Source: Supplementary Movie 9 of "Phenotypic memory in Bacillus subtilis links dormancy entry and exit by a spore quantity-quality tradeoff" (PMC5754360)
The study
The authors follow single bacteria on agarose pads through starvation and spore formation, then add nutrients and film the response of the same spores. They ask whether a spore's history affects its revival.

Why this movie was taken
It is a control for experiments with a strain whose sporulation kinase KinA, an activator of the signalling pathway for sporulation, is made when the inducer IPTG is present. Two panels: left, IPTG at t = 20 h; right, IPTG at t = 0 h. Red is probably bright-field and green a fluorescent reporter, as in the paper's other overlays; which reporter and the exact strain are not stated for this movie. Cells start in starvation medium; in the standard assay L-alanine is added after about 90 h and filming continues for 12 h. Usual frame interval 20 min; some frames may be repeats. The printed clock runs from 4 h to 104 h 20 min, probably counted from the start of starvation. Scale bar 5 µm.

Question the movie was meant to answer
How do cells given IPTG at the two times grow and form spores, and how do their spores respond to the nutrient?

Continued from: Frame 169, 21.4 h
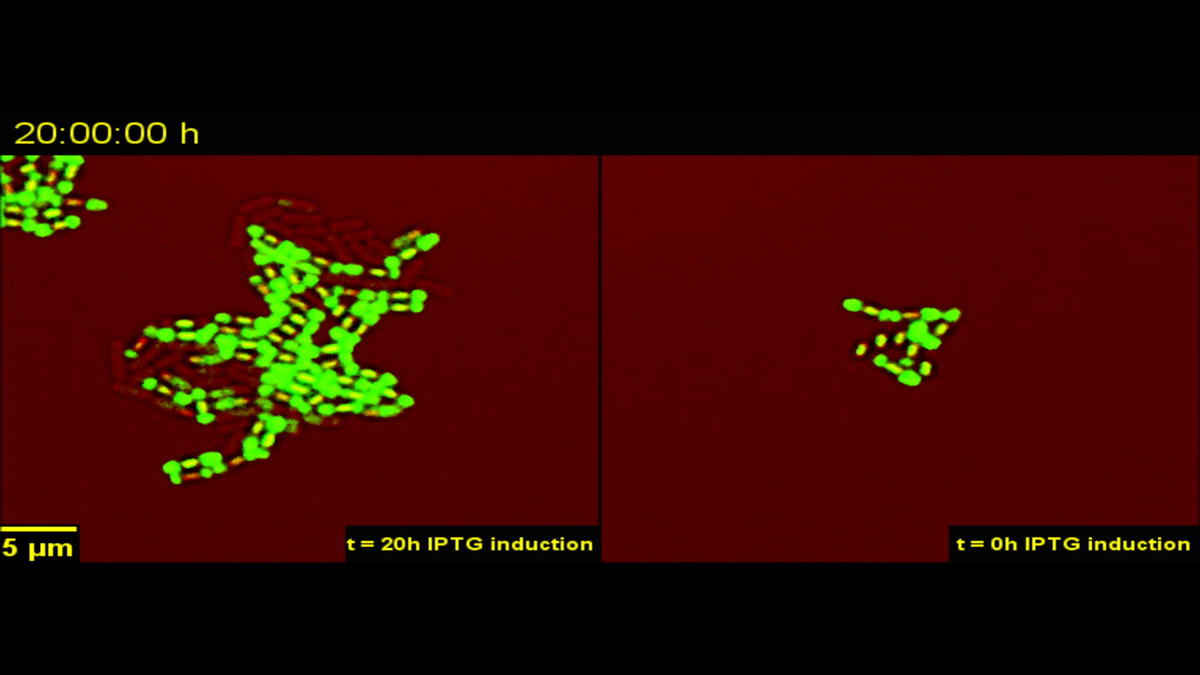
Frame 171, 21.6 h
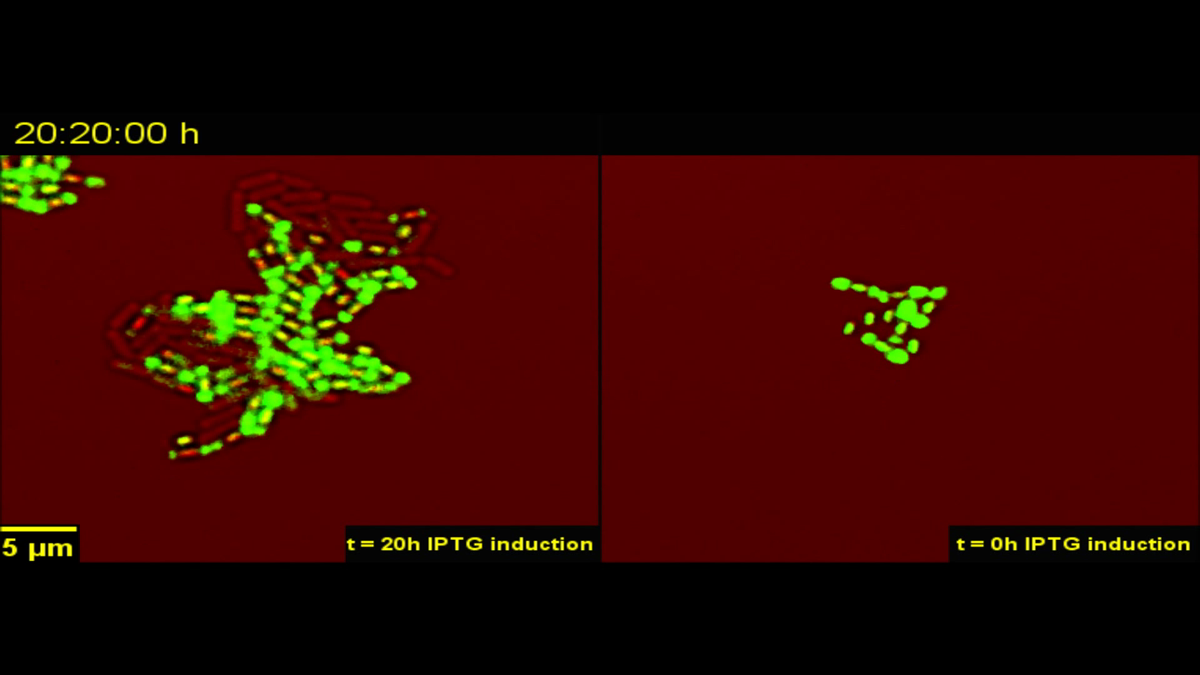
Mother cells in the late-IPTG lineage are probably continuing to lyse and free their spores, a step these cells had committed to before IPTG arrived. Between 20:00 and 20:20, the upper forespore at the tip of the lower chain loses the reporter-filled lobes on either side and is left as an isolated, dark-bordered body, while its neighbour keeps only shrunken remnants. Several lobes in the upper wedge and upper-right arm also shrink or disappear, leaving their bright bodies in place. This selective loss fits reporter escaping as mother-cell envelopes fail, while the forespores stay intact.

Loss is uneven, since many central lobes remain full. The pale rods look sharper and fill the upper wedge and left shoulder as smooth, unbroken cells; a focus change after IPTG addition helps show them and may explain some of the apparent lobe shrinkage.

No rod clearly starts a new forespore, and 20 min is too short to expect one from newly made KinA. The early-IPTG group keeps its arrangement of compact bodies and lobes; its altered brightness is probably focus, not maturation.

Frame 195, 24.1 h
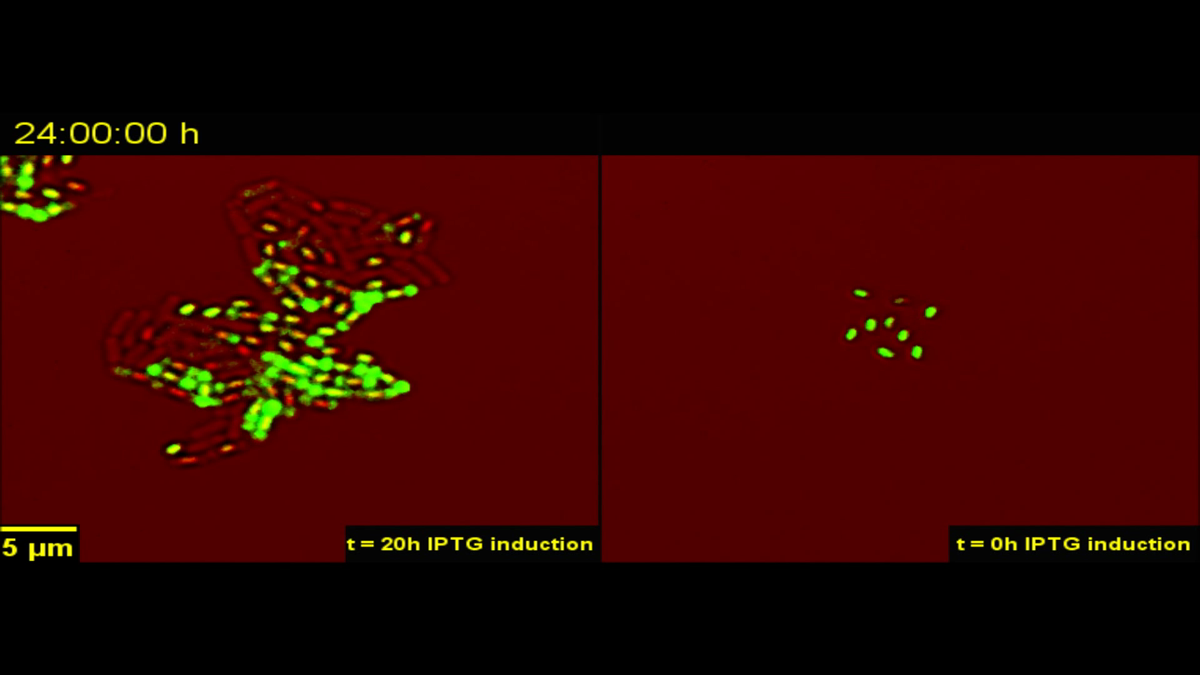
Mother-cell lysis finishes spore release in the early-IPTG group and runs unevenly through the late-IPTG lineage, where pale rods also begin to form spores. In the early group, the lower cell's lobes are gone at 21:20 and those of the long outer rods at 21:40. Inner lobes go mainly between 23:00 and 23:20, and the last at 24:00, leaving nine separate bodies around 1 µm long, one with little reporter. Release in nine cells has thus taken over nine hours. These bodies keep their reporter while the lobes lose theirs, as expected if sporulation autolysins open the mother-cell wall but not the coated spore.

In the late lineage, lobes disappear from the upper arm and left shoulder mainly between 21:40 and 23:20, exposing dark-bordered spores. Some central lobes turn grainy first, probably as cytoplasm degrades or leaks, while the lower-right cells mostly keep theirs.

New bright bodies sharpen inside pale rods of the upper wedge by about 23:00, and the lineage's total rises from about 50 to 63 by 24:00. They are probably forespores of a second wave. Refractility only three to four hours after IPTG is early for a full response, so these cells probably committed before or around 20 h.

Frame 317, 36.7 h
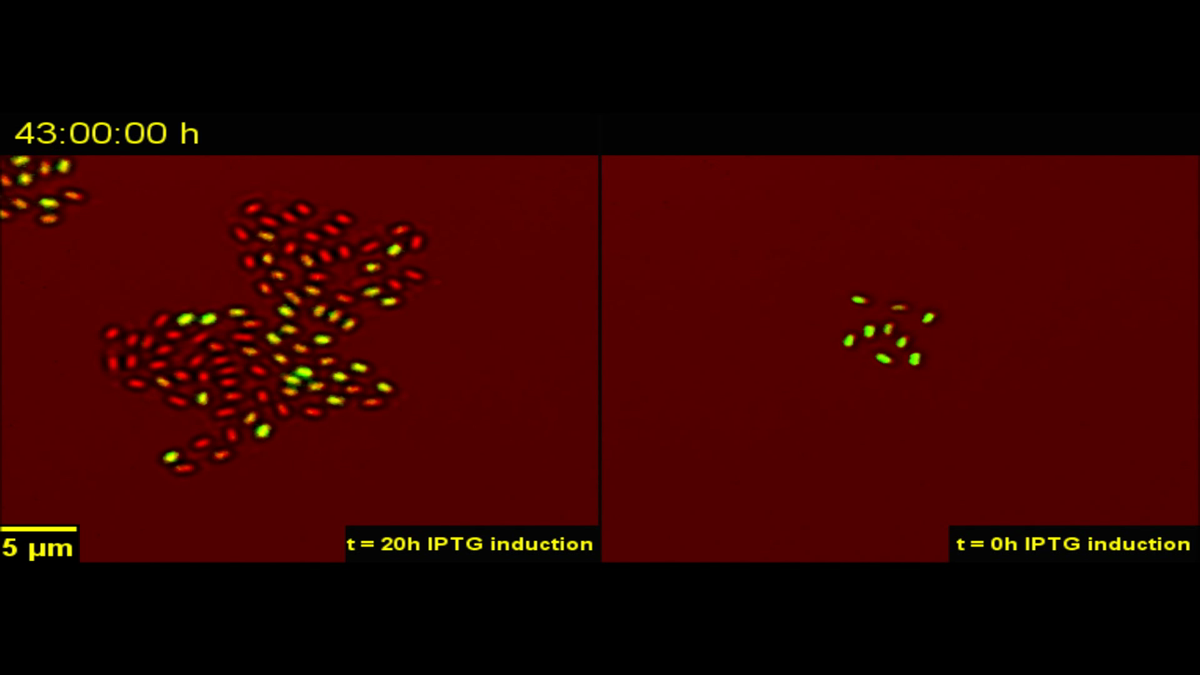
The late-IPTG lineage finishes sporulating and becomes a field of about ninety dormant spores, formed in two waves. The reporter-filled mother cells of the first wave lyse: most lobes turn grainy or vanish by 27:20, and the last, at the right tip, is gone by 32:40.

The second wave comes from the pale rods. Bright bodies keep sharpening inside them through the upper wedge, then the left shoulder, and the lineage's total climbs from about 63 at 24:00 to about 80 at 26:40 and 92 at 31:20. The rods then fade, leaving compact, dark-bordered spores by about 37:00. About 35 spores, nearly two-fifths, become refractile after 21:20. Those appearing 6-11 h after IPTG fit newly made KinA pushing hesitant cells into sporulation. In another movie of the study with no IPTG step shown, however, reporter-poor rods also sporulated late, up to about 38 h, so IPTG may hasten rather than cause this wave.

Second-wave spores carry very little reporter, typically under a tenth of that in first-wave spores, while early-IPTG spores resemble the richer first-wave ones. Each forespore probably inherits its parent's contents, diluted by extra growth. From 37:00 to 43:00 both populations hold steady, with no sign of germination.

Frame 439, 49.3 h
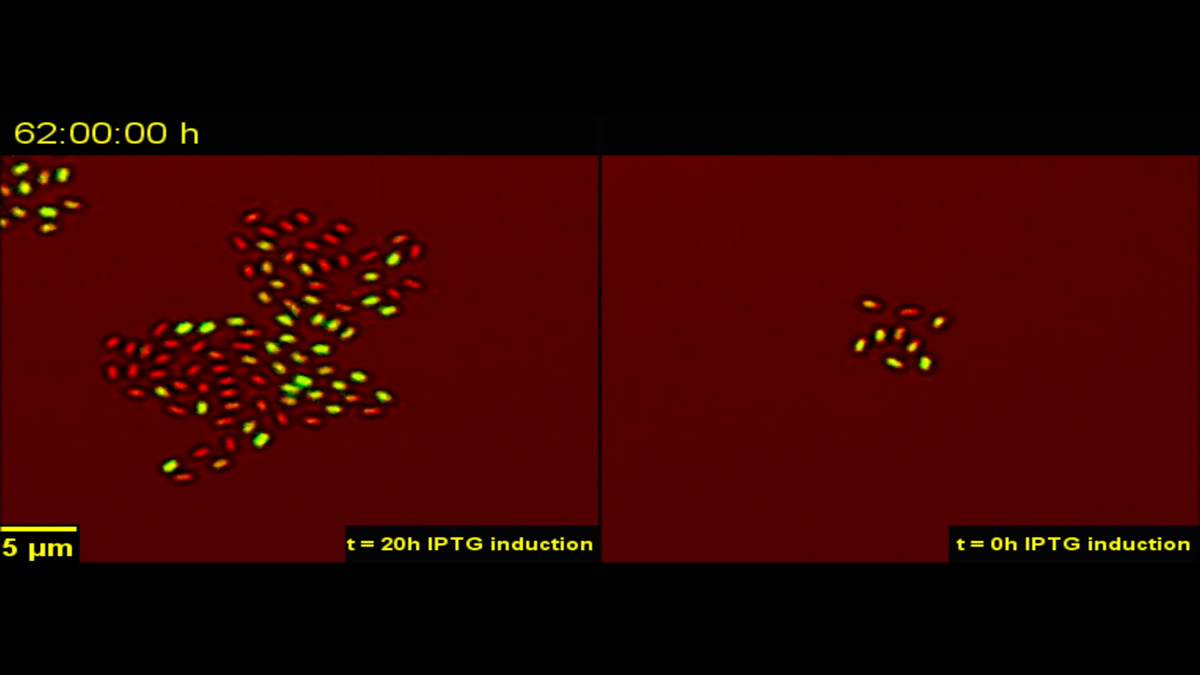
Both populations stay dormant. For 19 hours no spore visibly swells, loses its compact bright body or grows out, as expected before the planned L-alanine, and no vegetative rod resumes growth. The late-IPTG spores hold their positions, and those rich in reporter stay rich while their poor neighbours stay poor. That fits a dehydrated core in which proteins are neither made nor broken down quickly, so each spore carries forward what it received from its parent cell. Shared rises and dips in signal are probably focus. In other work, young spores can still degrade RNA, so quiet appearance need not mean complete inertness.

By 62:00 the early-IPTG bodies together show stronger bright-field signal and dark borders, best explained by refocusing. This supports all nine being refractile spores, including the one with least reporter. Within this small group reporter content already varies about ten-fold, so early IPTG has not made uniform spores.

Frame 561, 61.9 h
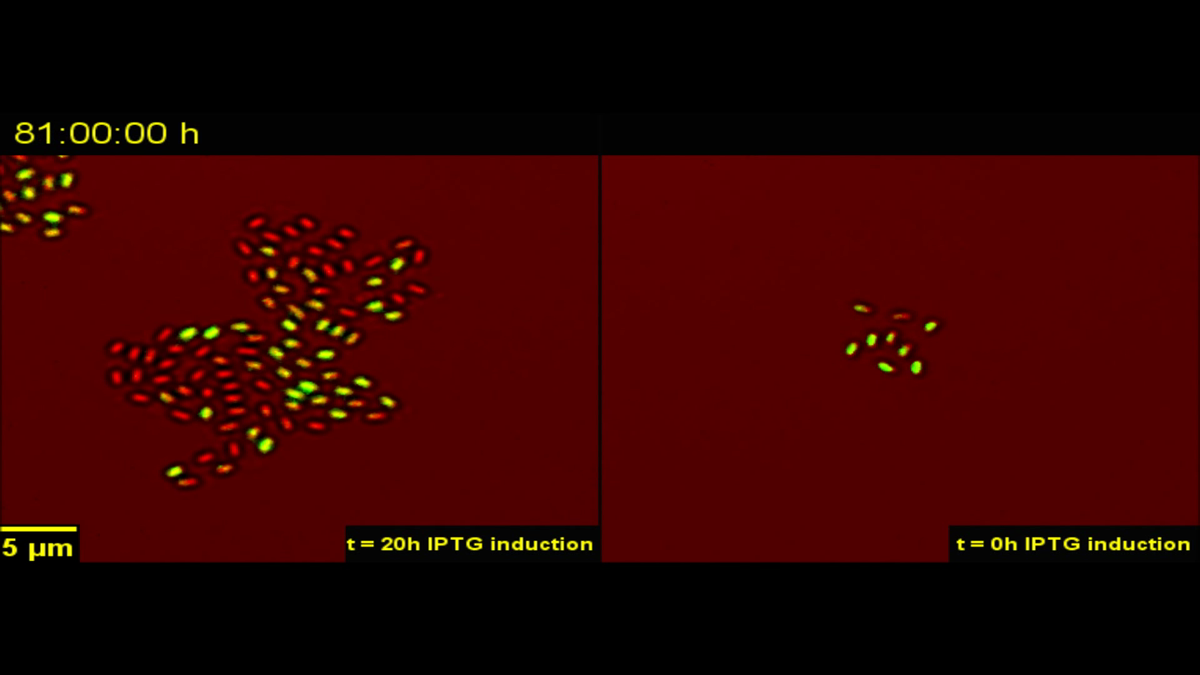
Both populations remain dormant from 62:00 to 81:00. None of the roughly ninety late-IPTG spores or nine early-IPTG spores visibly swells, grows out or disappears, and reporter-rich and reporter-poor spores keep their relative ranks. Spontaneous germination therefore looks rare here, giving a quiet baseline for L-alanine.

The early-IPTG spores lose much of their bright-field contrast by 65:20 and regain little by 81:00. Loss of refractility can signal germination, but these spores change together without enlarging, and late-IPTG spores dim and recover between 71:40 and 78:00. Germination does not reverse that way, so focus drift is the likelier cause in both groups, although it leaves the early spores' refractility harder to judge.

The populations are also ageing unequally: by 81:00 the early spores have been free for about 57 h or more, and the last late spores for about 44 h. Other work found that sporulation timing affects revival regardless of spore age (PMC7784978), but in this movie timing, age and inherited contents vary together.

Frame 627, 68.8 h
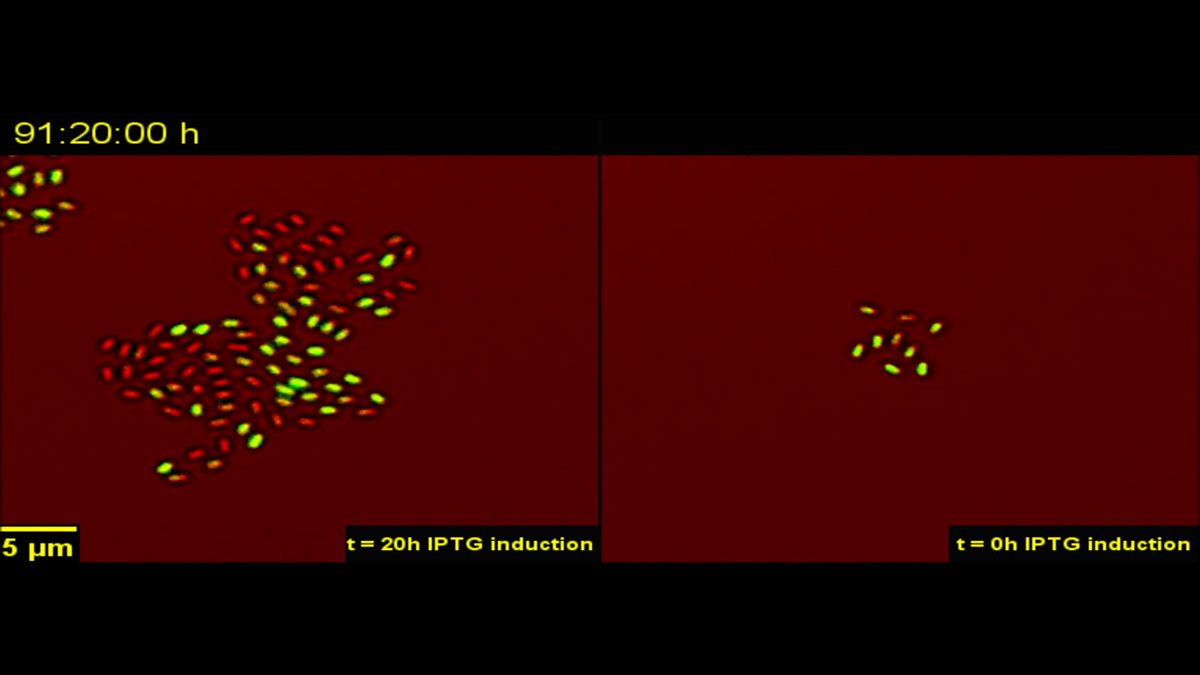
Both populations are still dormant and intact at 91:20, and no spore in either group swells, elongates or permanently loses refractility. The late-IPTG spores dim together toward 88:00 and then brighten again. The early-IPTG spores also regain bright-field contrast by 84:40, lose it at 88:00 and recover much of it by 91:20. Germinating spores release calcium-dipicolinate and rehydrate their cores, which does not reverse, so focus is the better explanation. This resolves my doubt about the early group: its spores are probably still refractile.

Reporter-rich and reporter-poor late spores keep their relative ranks, consistent with proteins being preserved in dry cores.

The planned 90 h has passed, but no L-alanine addition is marked. If filming continued for 12 h afterward, the 104:20 end puts addition near 92:20. The lack of response is therefore probably still baseline, not failed revival. Contact with L-alanine should show which spores have working GerA signalling.

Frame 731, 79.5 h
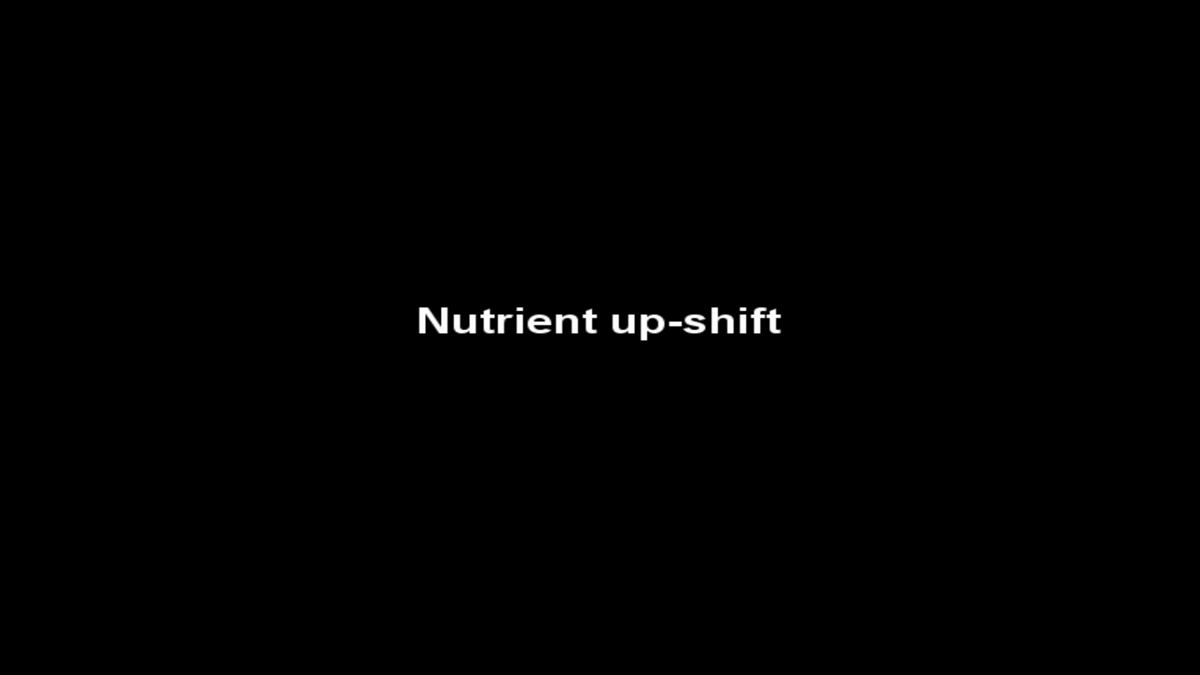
The spores have done nothing new: the clock holds at 91:20 while some are circled, and the card then marks the nutrient up-shift, presumably L-alanine. That puts addition at or after 91:20 and confirms that the preceding quiet was baseline.

All nine early-IPTG spores are circled, but only 23 of the roughly ninety late-IPTG spores are. These 23 are nearly all reporter-rich, and practically all had become refractile by about 21:00, in the first wave. None of the clearly later, reporter-poor spores is marked, yet more than thirty first-wave spores are also unmarked. So the circles do not simply mark early formation; they may identify spores that later revive.

Inheritance could connect these possibilities. L-alanine triggers germination through GerA, but outgrowth also needs fuel, and alanine dehydrogenase packaged into the spore can turn alanine into pyruvate. In other work this enzyme is a limited store shared out as starving cells divide, so later spores receive less and grow out less often in L-alanine (PMC7784978). Lost refractility would show germination; elongation would show outgrowth.

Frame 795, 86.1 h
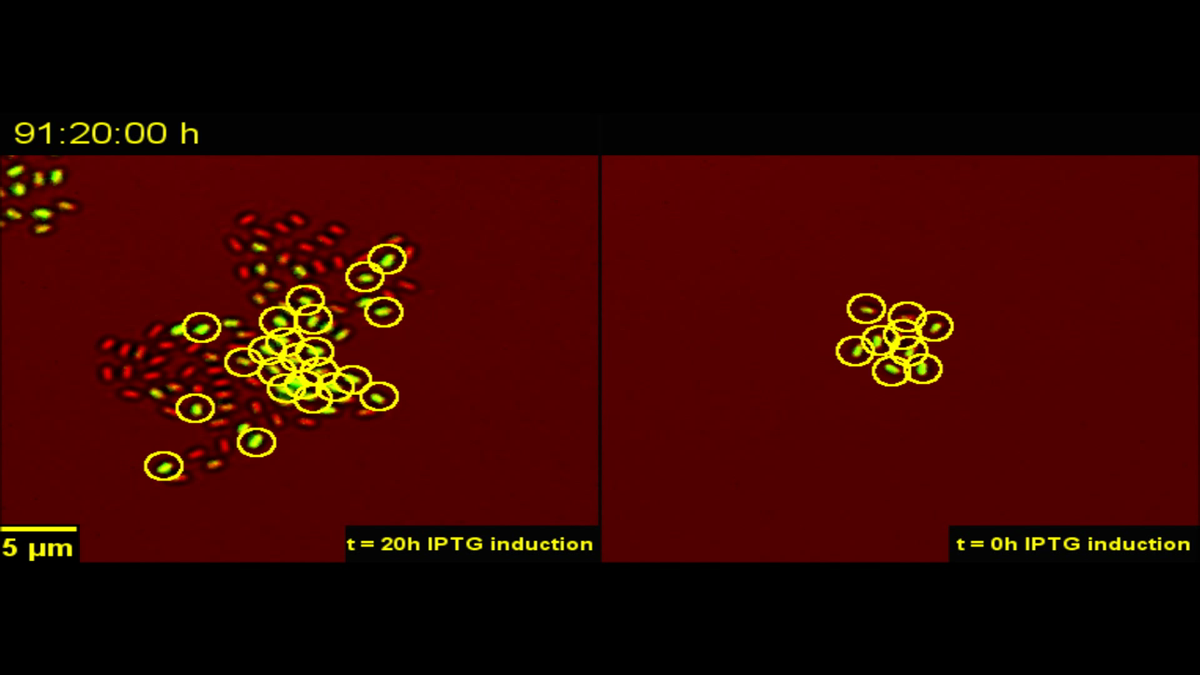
The spores have not visibly responded to the nutrient: the clock still reads 91:20, so this is their state at the up-shift. Late-IPTG spores keep compact bodies with dark borders, indicating that their cores remain dry and refractile, and none is swollen or elongated. The early-IPTG spores are also compact, though the crowded circles make their borders harder to judge.

The circles do not simply mark high reporter content. Several reporter-rich late spores are left out, including one touching a circled spore in the upper-right arm and another at the right edge of the central cluster, as are the intermediate spores of the upper wedge. Inherited reporter may therefore accompany whatever was selected, perhaps early formation or later revival, without fully defining it.

If L-alanine now reaches the GerA receptors, the first visible sign should be irreversible loss of refractility in individual spores at different times, unlike the shared, reversible focus dips seen before.

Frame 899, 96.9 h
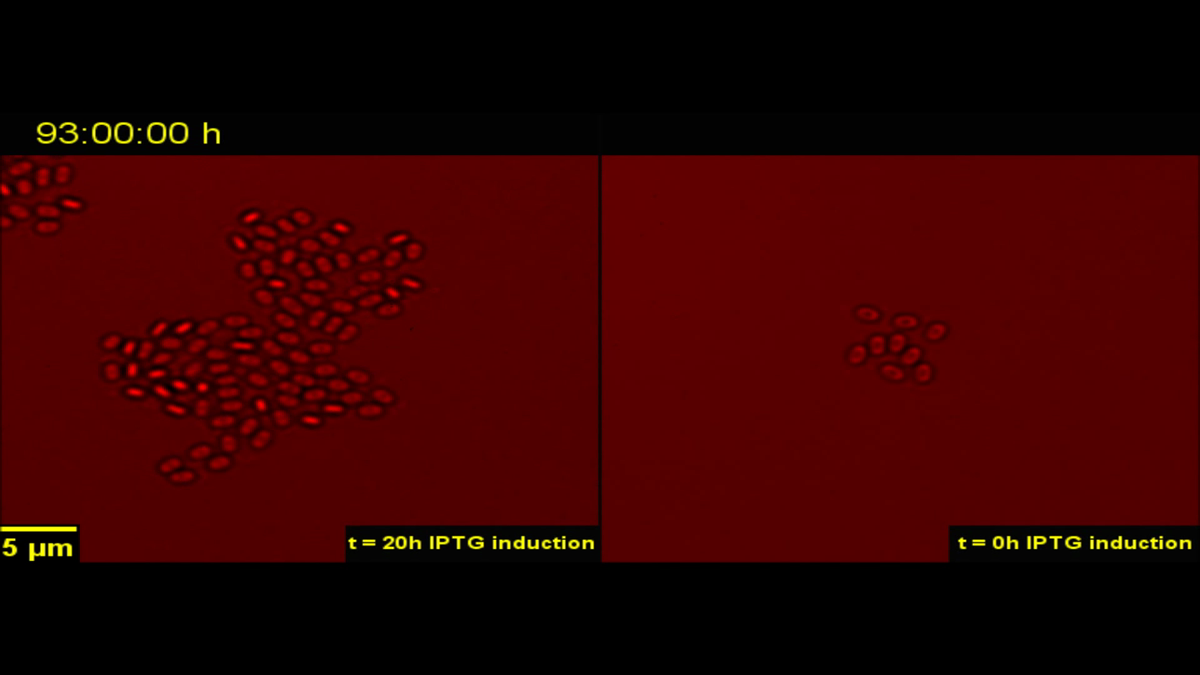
The spores are now germinating, probably because L-alanine has activated GerA. By 93:00, well over half of the late-IPTG spores and all nine early-IPTG spores have become dim, broader ovals with thin dark rims. This fits calcium-dipicolinate release, cortex breakdown and core rehydration. The spores have swollen modestly but not elongated, so outgrowth has not visibly begun.

In the late group, narrow, still-bright spores lie directly beside dim ones, which focus cannot explain; they are most numerous in the left shoulder. The whole early group is faint, so focus may contribute there.

The resolvable circled spores have all dimmed, but so have many uncircled, reporter-poor ones. Low inherited reporter therefore does not prevent germination, and the circles do not simply mark germinators; they could mark outgrowth. One uncircled, reporter-rich spore in the left shoulder remains bright beside its dimmed circled neighbour.

Reporter is absent even from that refractile spore, so its channel is probably not shown, rather than lost through germination.

